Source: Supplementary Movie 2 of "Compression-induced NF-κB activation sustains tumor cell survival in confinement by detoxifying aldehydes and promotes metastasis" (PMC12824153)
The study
The authors ask how metabolic enzymes bear on what happens to human lung cancer cells in tight spaces such as capillaries. They use cultured cells in transwell pores and microchannels, and mouse models. One enzyme they examine is ALDH1B1, an aldehyde dehydrogenase that converts aldehydes into carboxylic acids.

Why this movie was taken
It is one of four films of cells in PDMS microchannels, with control or ALDH1B1-depleted cells of two lines (A549 and H1299). This one shows A549 cells expressing EGFP (green) and a short hairpin RNA against ALDH1B1 (shALDH1B1); Movie 1 is the matching non-targeting control. DAPI (blue) was added before loading and marks cells that have lost membrane integrity, scored as dead. Single panel: fluorescence over a transmitted-light view, with channels running across the field. Channels are 10 µm high with constrictions 8 µm wide. Cells were loaded at the inlet for 24 h, then imaged every 30 min for over 48 h by the methods; no clock or scale bar is printed.

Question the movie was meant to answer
How do ALDH1B1-depleted A549 cells move in the narrow channels, and do they stay alive there?

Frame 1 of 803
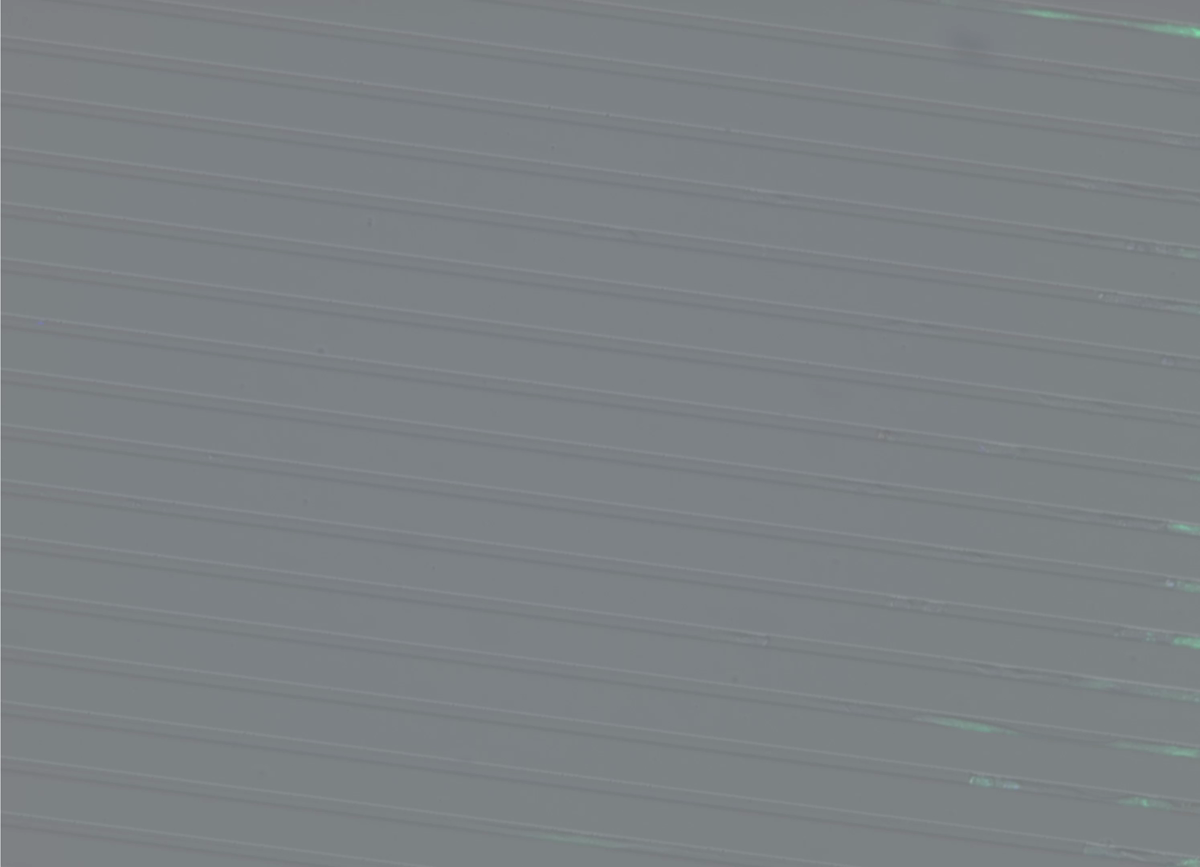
A549 lung carcinoma cells, depleted of ALDH1B1, have begun to crawl from what is probably the inlet side into microchannels that are mostly still empty. To advance in such a space, a cell generally has to flatten against the walls, push its front forward with actin, contract its rear with myosin and deform its nucleus, the stiffest large part. Squeezing can strain the nuclear envelope and plasma membrane and raise metabolic and oxidative stress, which generates reactive aldehydes. ALDH1B1, a mitochondrial enzyme, oxidises such aldehydes to acids, so the experiment asks whether cells short of it can still migrate and survive. Cytosolic EGFP shows cell shape and is usually lost when the membrane ruptures; DAPI then enters and binds DNA.

After the 24 h loading period, several cells are long, tapered spindles with continuous EGFP, as expected of intact cells moulded by the channel. Others are short, blunt and granular, with patchy EGFP, and a few faint DAPI-like specks lie beside or near cell material. These cells may already be damaged or dying, and faint, EGFP-poor material further along could be remains of cells or dim live ones. One frame cannot show movement, and blame for any death needs the non-targeting control.

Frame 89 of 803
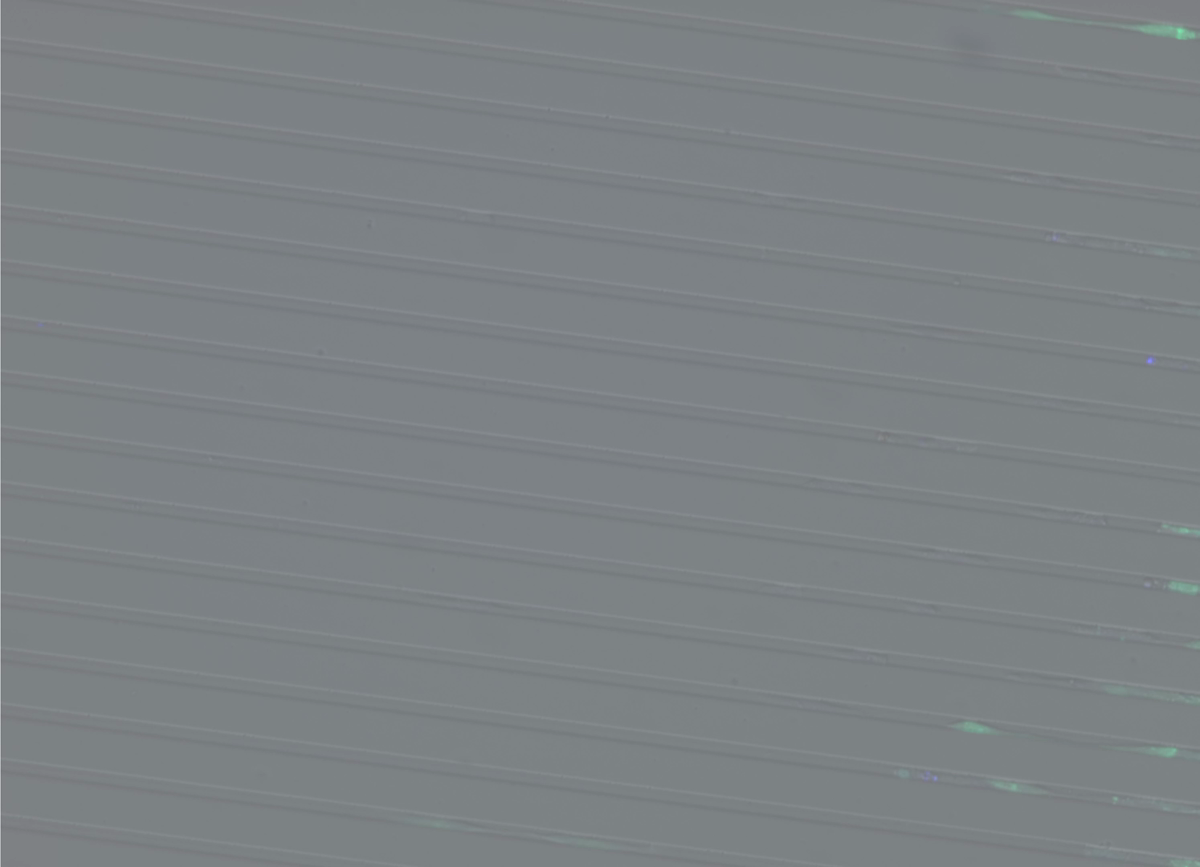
Three things now run side by side among the ALDH1B1-depleted cells: migration, death and division. The deepest dim EGFP cell draws in its ends, fills the channel as a short block with beaded strands left behind it, and by the end of the interval is two tapered cells, each with dim EGFP. I read this as mitotic rounding with retraction fibres, then division, so these cells can still cycle while confined. The front daughter goes deeper.

The clearest death is the blunt, granular cell noted earlier: it crept forward with patchy EGFP, then late in the interval broke into a dim fragment beside DAPI-positive specks. DAPI reached its DNA, so its membrane had become permeable; granularity came first, which fits a cell already failing, though the trigger is not visible. The cell behind it advanced, fastest at the end, and may have helped push it.

Granular material higher in the array became DAPI-positive early and stayed so, barely shifting, as expected of a corpse. Further DAPI specks have appeared in two other channels. Another spindle shortened without advancing, perhaps because its adhesions detached and myosin retracted its ends; it remains DAPI-negative.

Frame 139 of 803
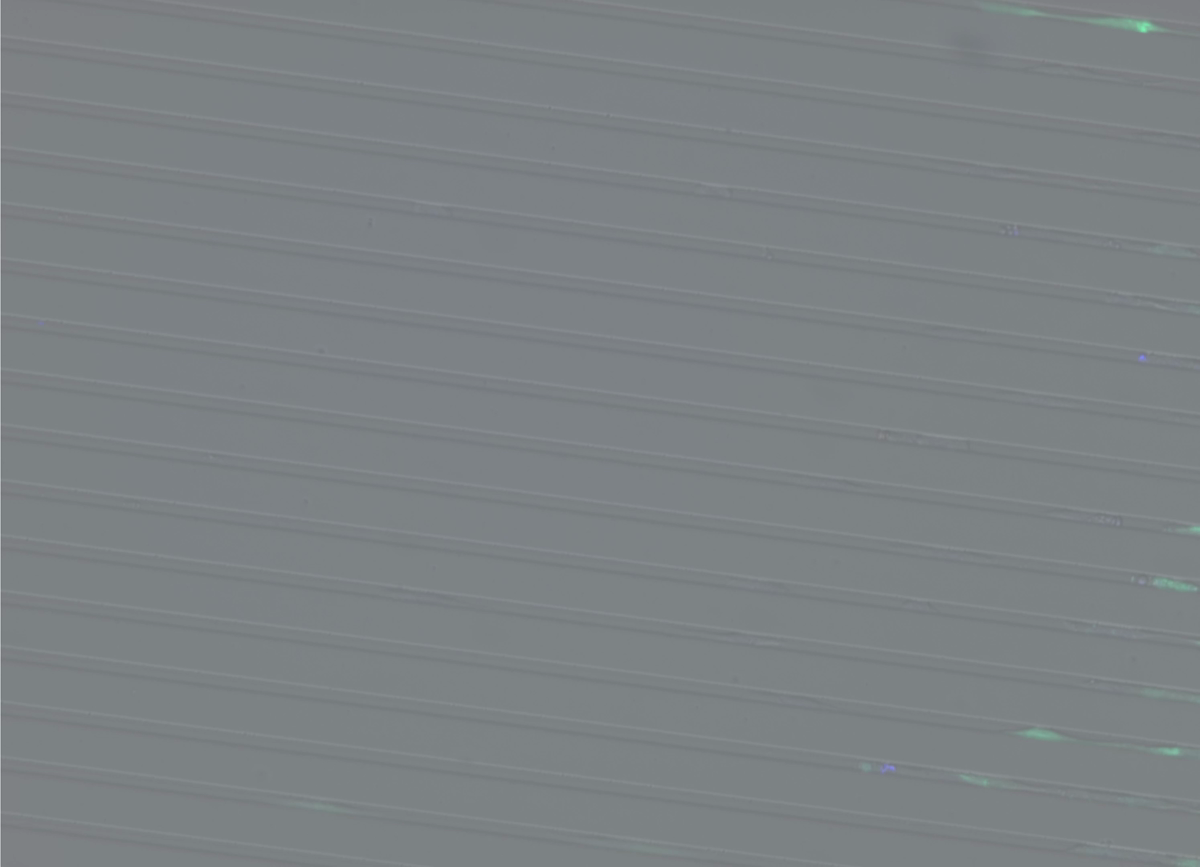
Some surviving ALDH1B1-depleted cells are now changing direction, so depletion has not stopped them moving but they do not all keep going forward. The spindle that had shortened backs steadily toward the inlet and comes close to its neighbour. I read its earlier rounding-up as the start of a reversal rather than simple detachment: its front probably retracted and actin and myosin re-polarised. Two cells near the entrance also retreat, one of them mostly at the end. The two dim daughter cells separate widely, the front one running deeper while the rear one slips toward the inlet, so they polarise in opposite directions after division. The bright cell in the topmost channel also goes deeper.

The fragmented corpse and the cell behind it travel deeper together, at nearly constant spacing. Dead material cannot crawl, so the follower probably pushes it, through a thin front or the fluid between them; channel flow remains possible. Higher up, DAPI-positive specks at the front of an EGFP-poor body move inward with it, while an older corpse shifts only slightly.

Faint DAPI may appear late in a granular, EGFP-poor cell near the entrance, possibly a new death. The reversing cell keeps continuous EGFP and excludes DAPI, so its membrane appears intact.

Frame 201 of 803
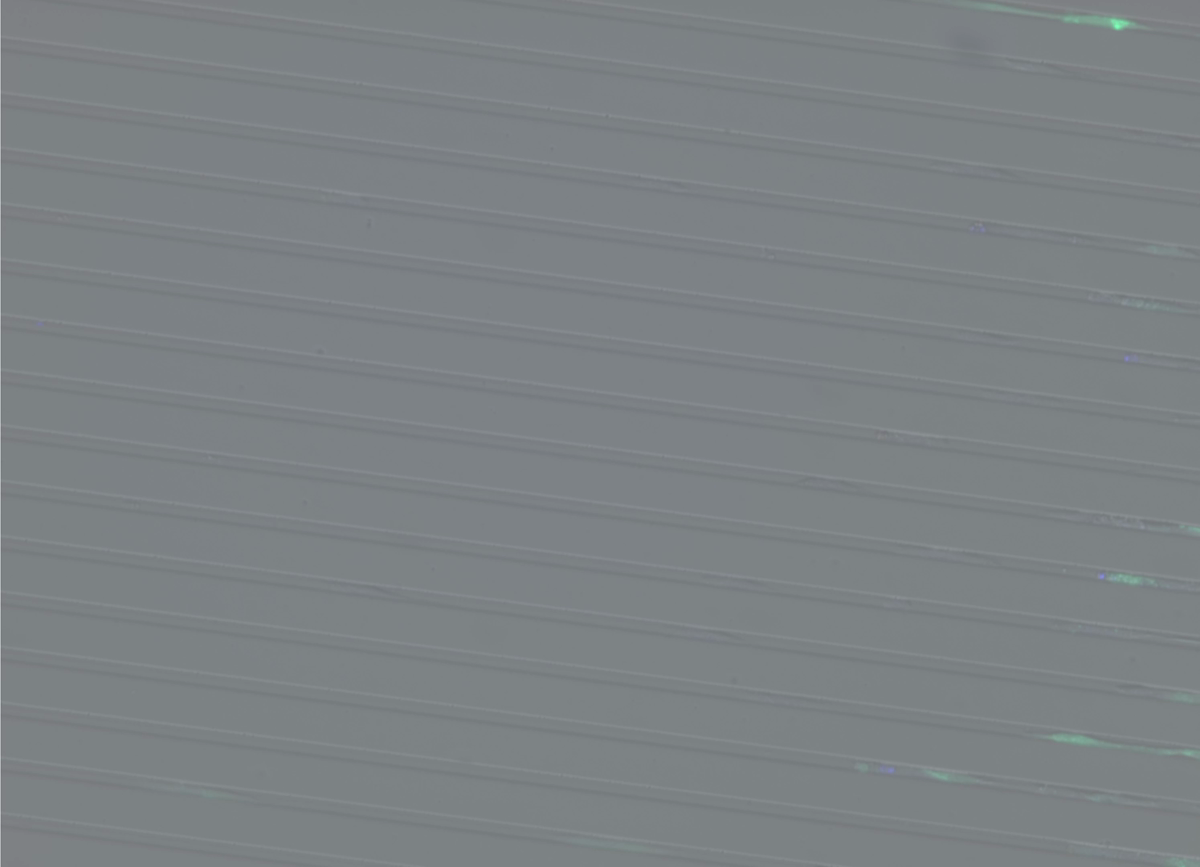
The ALDH1B1-depleted cells keep splitting into advancing and retreating ones, and the clearest corpse no longer moves with the cell behind it. That follower first slips back slightly, then turns and advances, fastest at the end, closing much of the gap while the DAPI-positive remains stay put. This weakens my earlier idea that fluid between them transmits the push; direct contact, or separate drift, fits better.

Near the entrance, a cell with patchy EGFP moves deeper in the second half, with a DAPI-positive speck held at its front. Its body keeps EGFP and stays DAPI-negative, so it is probably alive and pushing debris, although the speck could be its own damaged fragment.

The dim leader travels furthest, supporting the view that it is alive. The reversing spindle continues toward the inlet, stretched and close behind its retreating neighbour, so its new polarity has persisted. I see no clear new death.

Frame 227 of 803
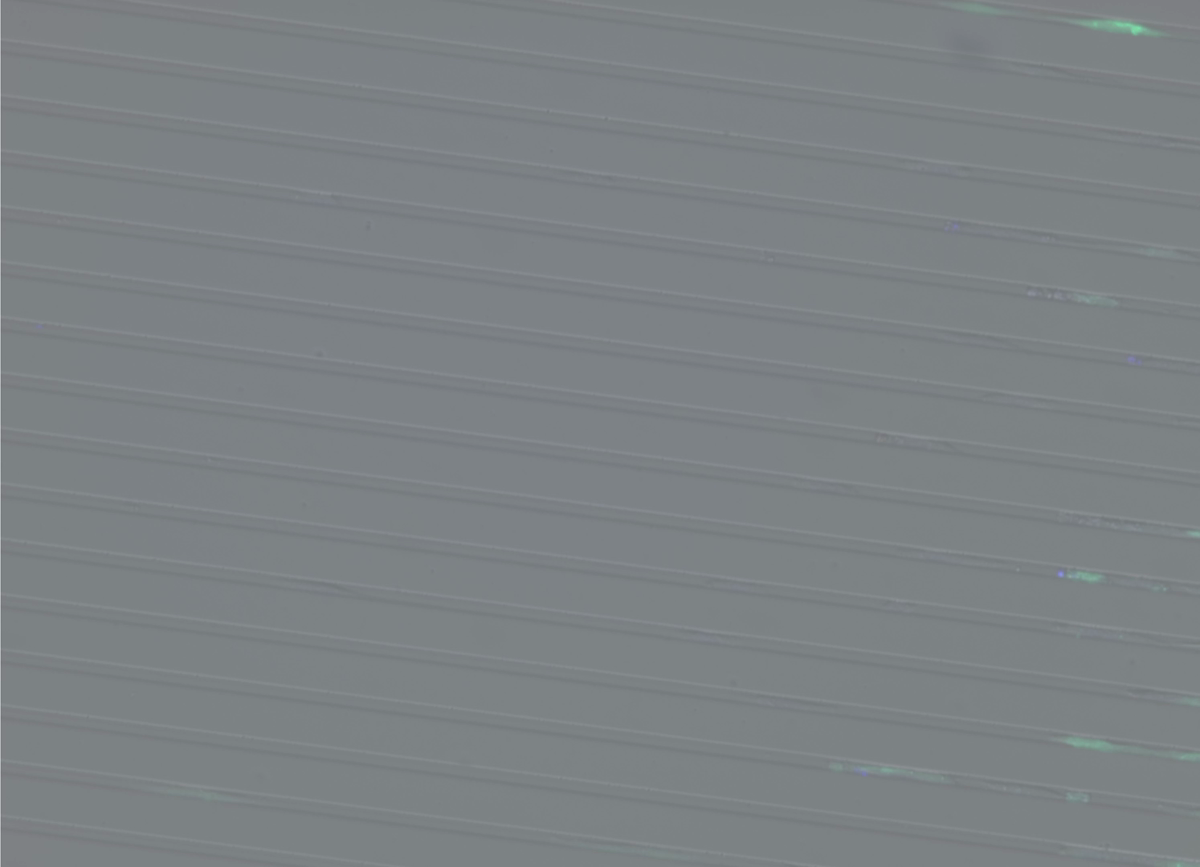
The cell behind the clearest corpse has caught up with it, and the remains have started moving deeper again. They stayed put while the gap was open and now travel more slowly than the approaching cell, until EGFP overlaps the DAPI-positive specks. This favours pushing by contact; the cell may also be squeezing alongside or engulfing the remains, which these frames cannot separate. DAPI specks in one other channel also drift inward while those in another stay still, so uniform flow across the array is unlikely.

The patchy cell carrying a DAPI speck now advances about three times as fast as just before, its body shortened, leaving a small EGFP patch behind: perhaps a torn tail, or another cell. Higher up, a granular, dim cell also speeds forward with faintly DAPI-positive grains ahead of it.

Forward movement is not universal. The deepest dim cell has paused, the topmost bright cell pulls back slightly and the reversing spindle creeps inletward. Behind the corpse's follower, a cell that was stretched has abruptly become a compact, granular block. It keeps its EGFP and shows no DAPI, so it may be failing but its membrane still holds.

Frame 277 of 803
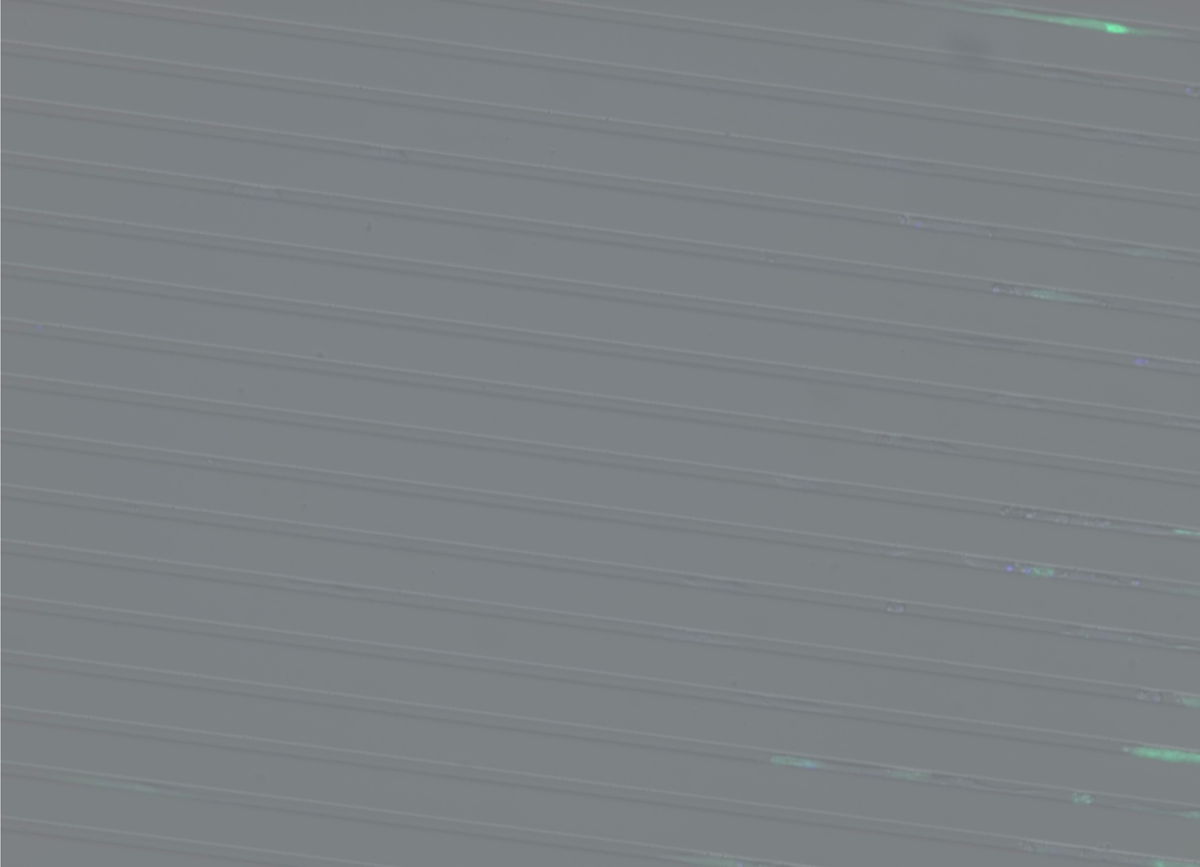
An ALDH1B1-depleted cell without visible EGFP appears to divide just ahead of the patchy cell. Its thin body shortens, two dense masses separate inside it, and soon two cells move apart, one deeper and one back toward the patchy cell. Cell division therefore continues in the channels while neighbours lose membrane integrity.

The small EGFP patch trailing the patchy cell dims and becomes DAPI-positive midway through the interval, so it holds DNA: more likely a small cell or nucleated fragment than the simple torn tail I suggested. At the end, a second DAPI speck appears at the front of the patchy cell itself and its EGFP shrinks, although it kept advancing throughout. It may be starting to die, or have met more debris.

At the clearest corpse, the follower's EGFP now reaches past the DAPI speck and joins the corpse's own leading fragment, while a dimmer EGFP segment lags. Pushing from behind alone does not explain this overlap; squeezing past while dragging the remains, or engulfing them, fits better.

The reversing spindle first retracts its deeper tip quickly, then backs slowly toward the inlet, as expected of rear contraction. The deepest dim cell resumes advancing. An EGFP-poor cell shortens into a granular block in which faint DAPI appears at once and persists, so it is probably dying.

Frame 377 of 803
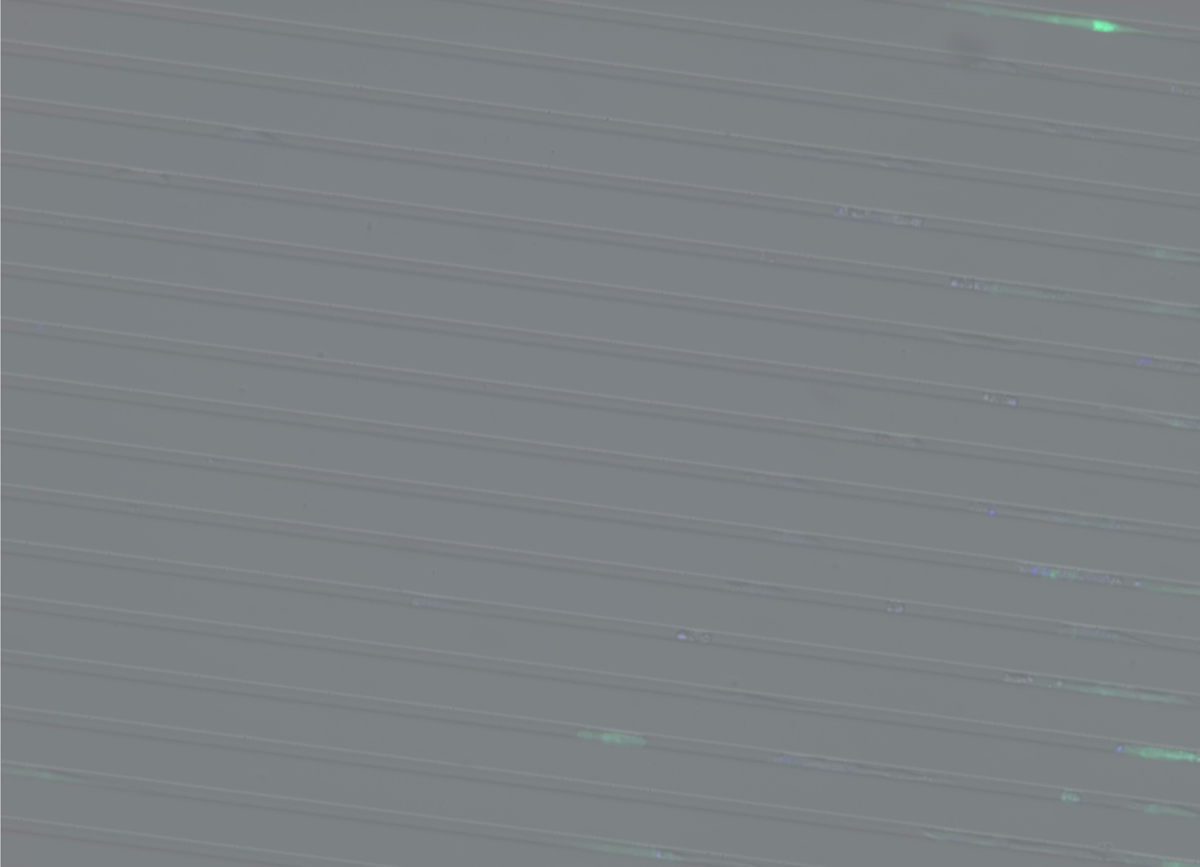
More ALDH1B1-depleted cells lose membrane integrity, while one survivor frees itself from the clearest corpse. That cell stalls, gathers its trailing EGFP segment into one compact body, then advances in irregular steps, leaving faint DAPI-positive remains behind. This favours squeezing past and dragging debris over lasting engulfment; the cell probably pulled its rear free. Behind it, an EGFP-poor cell shortens into a block with two dense areas and then stretches out as two linked bodies, probably another division.

Two EGFP-poor cells in other channels collapse from thin, stretched bodies into granular blocks at nearly the same time. DAPI is faint in both within about two images (an hour at 30 min each) and then builds slowly, so loss of shape comes before or with the first leak, and entry is gradual.

The patchy cell stops and is carried slightly back. The EGFP-poor daughter ahead lies against its front, and the DAPI specks and EGFP granules come to lie along a translucent body, so they may be debris from a dying cell overlapped, pushed or taken up by that neighbour.

The reversing spindle, or the neighbour it overlaps, extends again and then retracts with a DAPI speck at its tip; the speck's return suggests attachment. The deepest dim cell still advances, so death remains uneven.

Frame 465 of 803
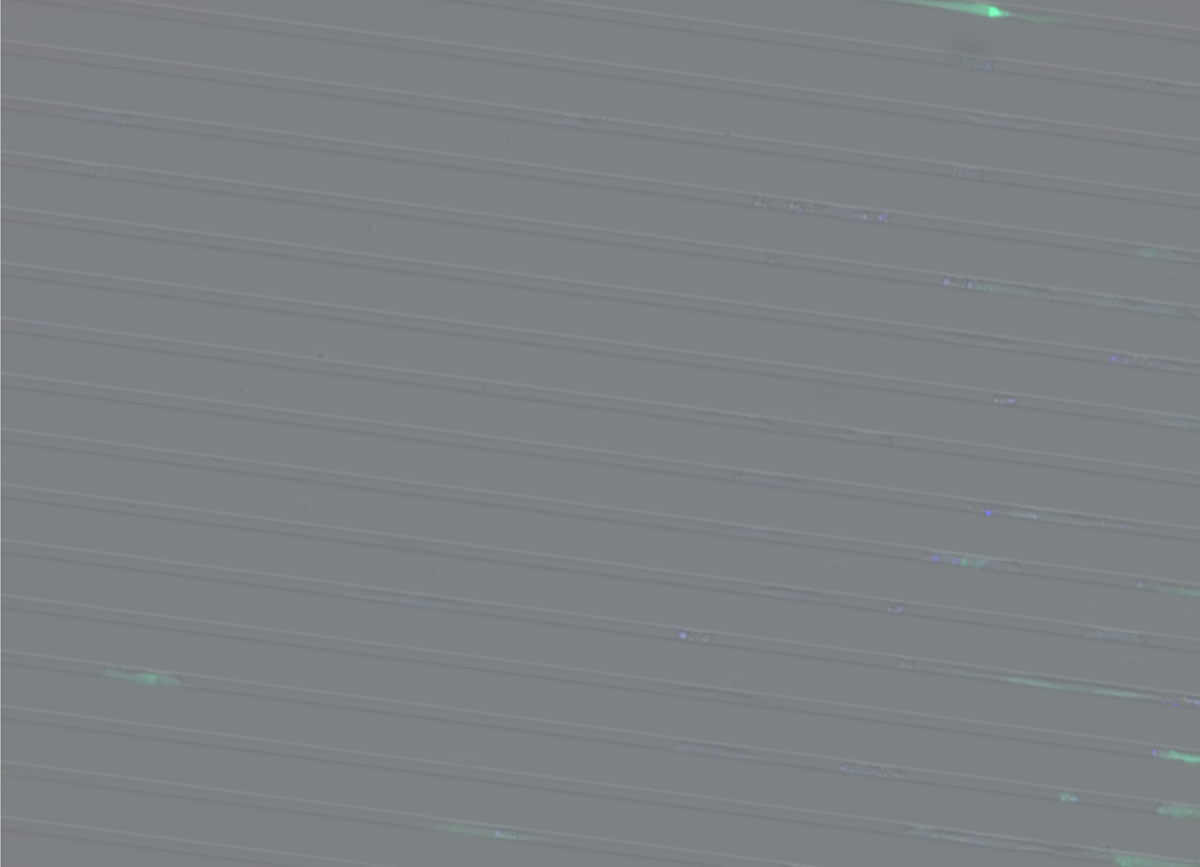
Surviving ALDH1B1-depleted cells keep migrating deeper, some of them far, while corpses mostly stay put. The cell that freed itself from the clearest corpse advances furthest as one compact, DAPI-negative body, so its squeeze left it able to move. The deepest dim cell gradually leaves view. Its sister also runs deeper with continuous dim EGFP, dragging DAPI-positive granules at its rear, so a cell can migrate well with dead material attached. Two more pairs of EGFP-poor cells, each previously one long body, part in other channels, probably after division; in one pair the rear member then collapses into a granular block.

The patchy EGFP granules and DAPI specks pause and then move inward as a group within a translucent, EGFP-poor outline. The mover may be a live EGFP-poor cell carrying this debris, or the patchy cell itself surviving. A small granular block ahead of a long spindle moves when the spindle's thin front reaches toward it and rests between, as expected of pushed debris.

Elsewhere, a granular DAPI-positive cell breaks into separated clumps, as expected of a disintegrating corpse. The bright spindle near the entrance retracts with its tip speck, supporting attachment.

